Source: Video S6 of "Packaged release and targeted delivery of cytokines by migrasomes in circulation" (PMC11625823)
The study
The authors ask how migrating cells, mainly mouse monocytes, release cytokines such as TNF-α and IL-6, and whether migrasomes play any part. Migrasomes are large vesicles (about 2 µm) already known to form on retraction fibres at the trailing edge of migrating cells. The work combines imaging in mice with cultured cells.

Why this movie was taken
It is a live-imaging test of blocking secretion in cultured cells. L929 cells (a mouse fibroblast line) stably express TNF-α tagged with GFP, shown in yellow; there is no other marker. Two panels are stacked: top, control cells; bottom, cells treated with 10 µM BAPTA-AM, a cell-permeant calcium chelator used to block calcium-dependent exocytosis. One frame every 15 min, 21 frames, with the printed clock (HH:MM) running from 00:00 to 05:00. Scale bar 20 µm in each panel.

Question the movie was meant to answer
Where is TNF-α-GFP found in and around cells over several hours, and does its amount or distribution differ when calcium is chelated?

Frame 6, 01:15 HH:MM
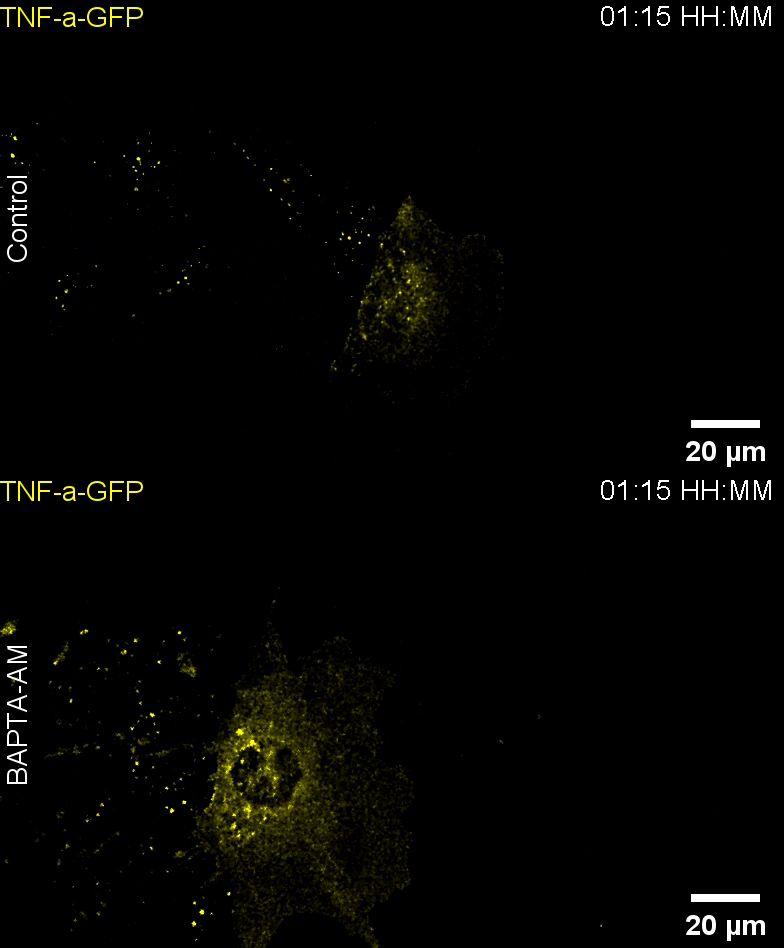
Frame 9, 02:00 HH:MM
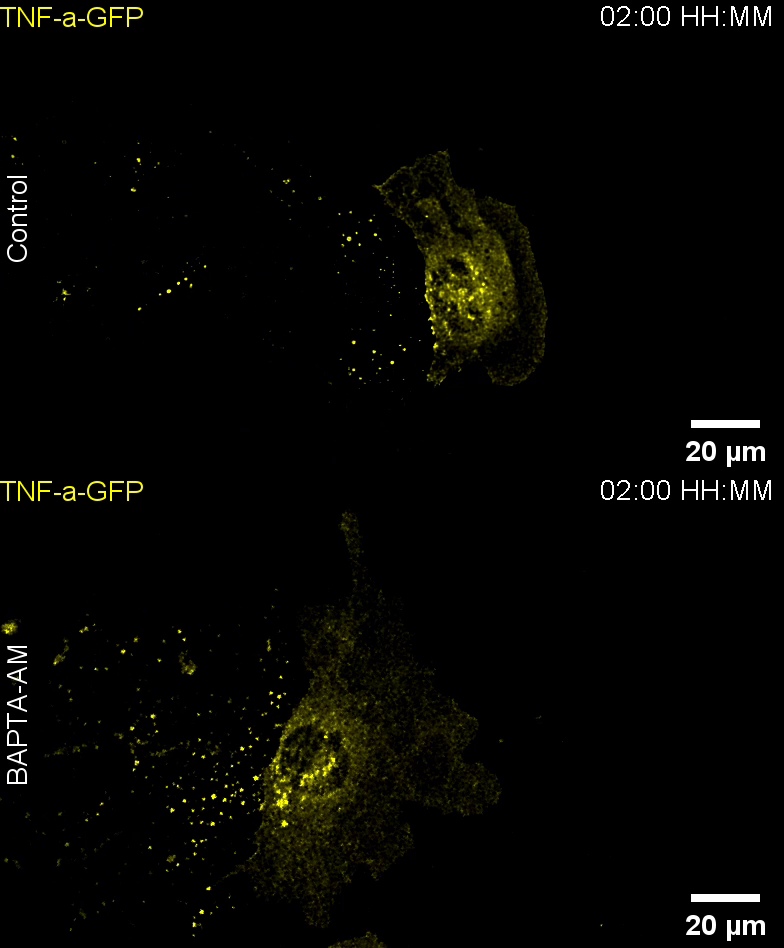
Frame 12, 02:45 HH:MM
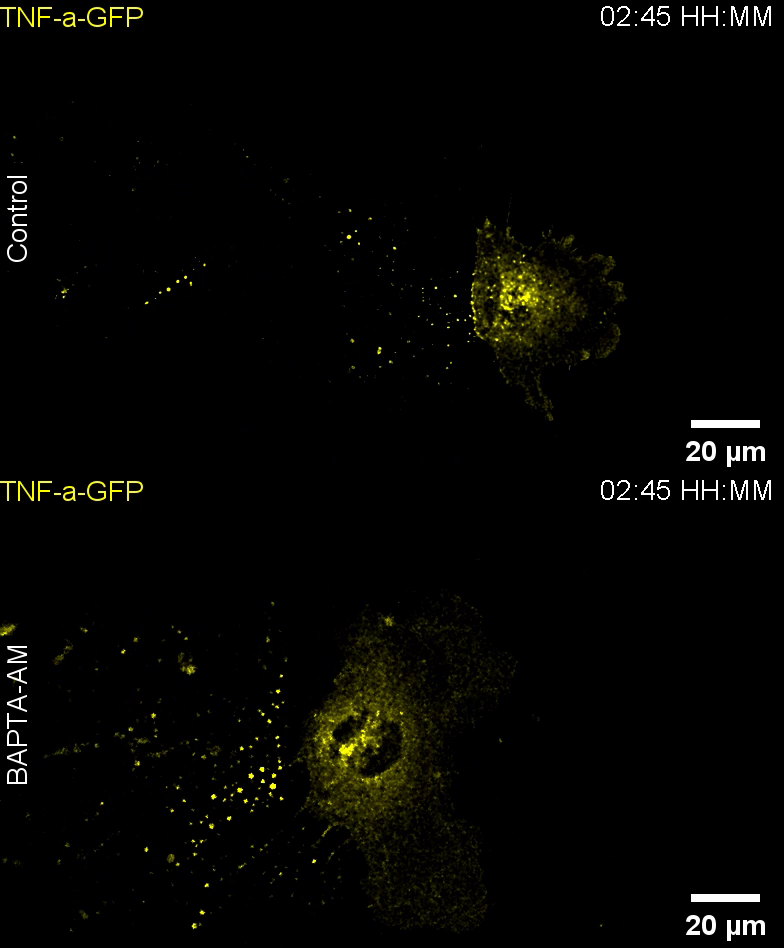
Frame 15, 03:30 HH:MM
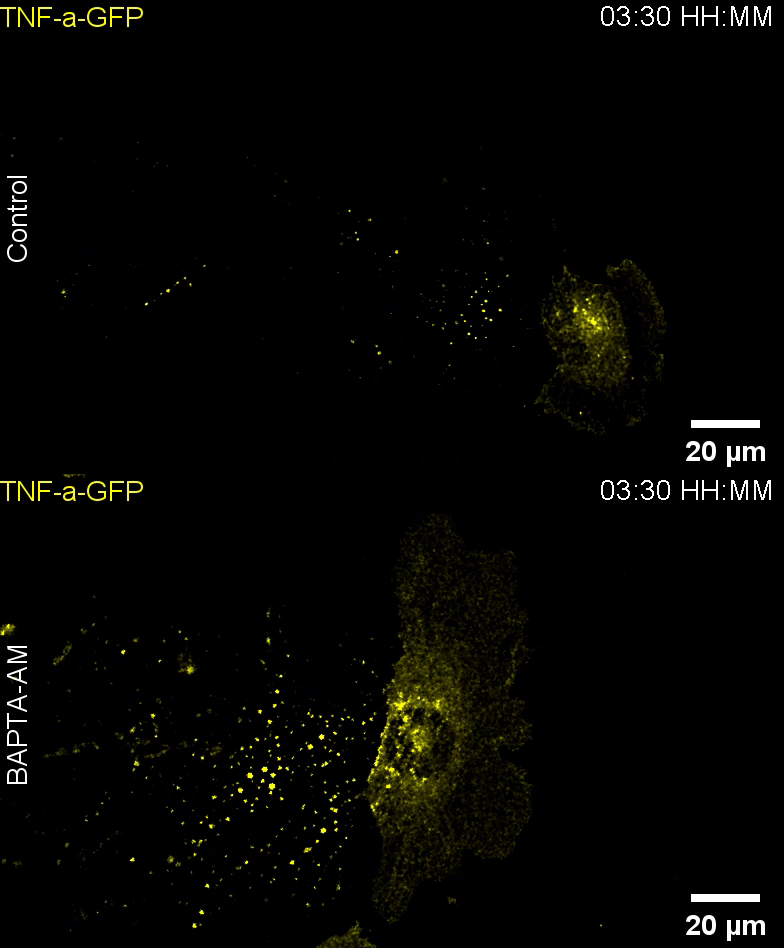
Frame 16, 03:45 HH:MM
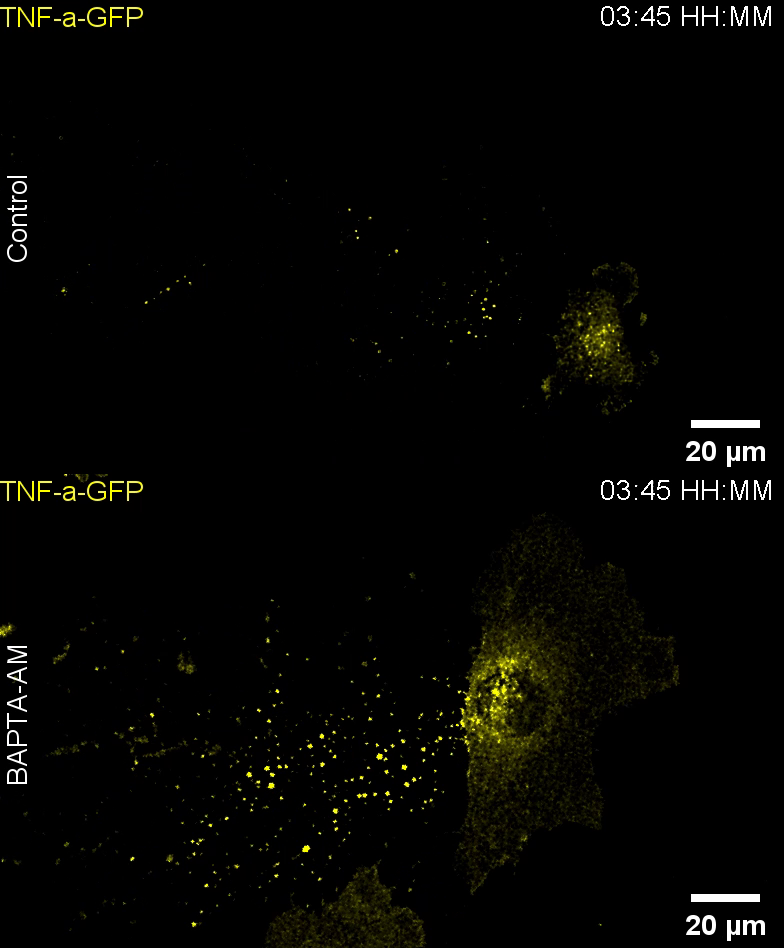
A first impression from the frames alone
Detached TNF-α-GFP deposits keep their signal longer under calcium chelation, so cargo may be lost after deposition. Seen: the control trail thins and fades until fewer than 20 bright spots remain at 05:00, while about 220 remain behind the BAPTA-treated cell. By my earlier estimate, spots laid at 01:15-02:30 keep about 45% of their signal after an hour in the control and about 80% under BAPTA. Inference: remnants already separated from the cell body may still release TNF-α by a calcium-dependent step, so BAPTA would block release from the deposit rather than delivery to it. Against this, spots laid at 02:45-03:30 fade about equally in both cells, and focus varies.

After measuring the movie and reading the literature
Cytokine deposits fade slower when calcium is blocked
In one control cell, cytokine-filled spots left on the ground dimmed faster for part of the movie than those behind one cell with calcium chelated; the paper already reports that detached spots release cytokine and that the chelator blocks this.

A crawling fibroblast leaves vesicles (migrasomes) carrying TNF-α-GFP. Do they lose it afterwards, and does chelating calcium prevent that?

The decisive test, BAPTA added after detachment with z-stacks and a membrane label, cannot be run on this movie, which has one cell per condition. Two measurements go against the idea. Spots laid at 02:45-03:30 fade about equally (0.65 against 0.75 left after an hour). In the IL-6 movie, S7, control deposits kept more signal than BAPTA deposits in 6 of 7 windows before a focus-like step.

What is seen is narrower. For spots laid at 01:15-02:30, 0.45 of the signal remains after an hour in control and 0.89 under BAPTA; unsaturated spots of similar starting brightness give 0.55 against 1.14. The control was lower in 5 of 6 laying frames here, 2 of 4 later, 7 of 10 together; resampling by laying frame, the early difference is 0.45 with a wide interval of 0.08-0.71. By 05:00 there are 6-31 control spots against 130-250, depending on threshold, but that count mixes loading with loss: new BAPTA spots also start brighter. Control focus jumps at frames 4-5, and its section changes late.

Other movies supply part of the missing control, without calcium. In S4 (one cell), TNF-BFP spots lose more than their membrane dye in 19 of 21 overlapping windows after background removal, and in 21 of 21 for unsaturated dye. The dye itself falls to 0.55-1.02 per hour, so mechanical loss matters. In S9 one purified migrasome loses half its TNF-α-GFP in 46 minutes with dye unchanged.

The paper tests calcium directly. Its section on sustained release and Fig. S5c report that isolated monocyte migrasomes lose TNF-α and IL-6 over 24 h and that BAPTA-AM inhibits this. Fig. S3a shows this movie with population statistics, and Fig. S2 shows more carriers retained under BAPTA. The companion paper found BAPTA-retained vesicles in L929 migrasomes.

So the inference is already a stated conclusion of the source. For this pair of cells I put calcium-dependent loss from deposits as a main cause at about 60%, with focus drift the chief rival. The mechanism is inferred, and 'rather than delivery' is not supported. Left as new is only a rough, unreplicated decay rate on the dish.

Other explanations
1. Focus or section drift in the control, about 20%. For: jumps at frames 4-5, changed section and wider spots late; most early-cohort clocks run to frame 16. Against: S4 and S9 show cargo loss beyond membrane dye, though not in this cell. Certain to contribute to single frames.
2. More cargo per deposit under BAPTA with equal decay, about 10% alone. For: brighter new spots, late cohort equal, S7 not slower under BAPTA. Against: brightness-matched early spots differ.
3. Mechanical loss, retraction or rupture of the deposits, about 7%. For: WGA falls with TNF in S4 (0.55-1.02 per hour). S6 has no membrane marker over time to exclude it.
4. Bleaching or display scaling, about 3%. Oldest BAPTA spots keep about 65% over 5 h (639 to 414), but this bounds control bleaching only if settings matched, which is not stated in the passages read.

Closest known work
PMC11625823 (source, opened): same conclusion, from isolated migrasomes and blots; it does not plot per-spot decay on the dish.
PMC11291916 (passages opened): L929 distal migrasomes hold fewer intraluminal vesicles, BAPTA increases them, VAMP2 vesicles fuse with the migrasome membrane. Same mechanism; no timed TNF-α loss after deposition in the passages read.
PMC11473597 (review, passages opened): release by migrasome exocytosis, leakage or rupture.
PMC11081009 (opening only): migrasomes proposed to degrade and release content.
Left as new: only an unreplicated decay estimate for deposits on the dish.

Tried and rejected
- S7 as support: rejected. Its control trail drops in one step (7.2 to 3.0, frames 32-33) while the cell brightens, like focus or exposure; windows crossing it give 0.38 and 0.28 in control vs 0.79 and 0.65 and were not counted. Before it the direction is reversed.
- My first S4 WGA figures (0.76-0.99) were not background-subtracted and flattered the dye; replaced by a check.
- Old vs young spots frame by frame: too noisy.
- A stable bright object at the left edge of the BAPTA panel is probably saturated and may overlap the label; not used.
- Choosing spots bright at the end raises control retention to 0.48-1.06 for windows starting at frames 6-17, vs 0.72-1.02 under BAPTA. Selection inflates apparent fading, and the last window reverses (1.06 vs 0.80).

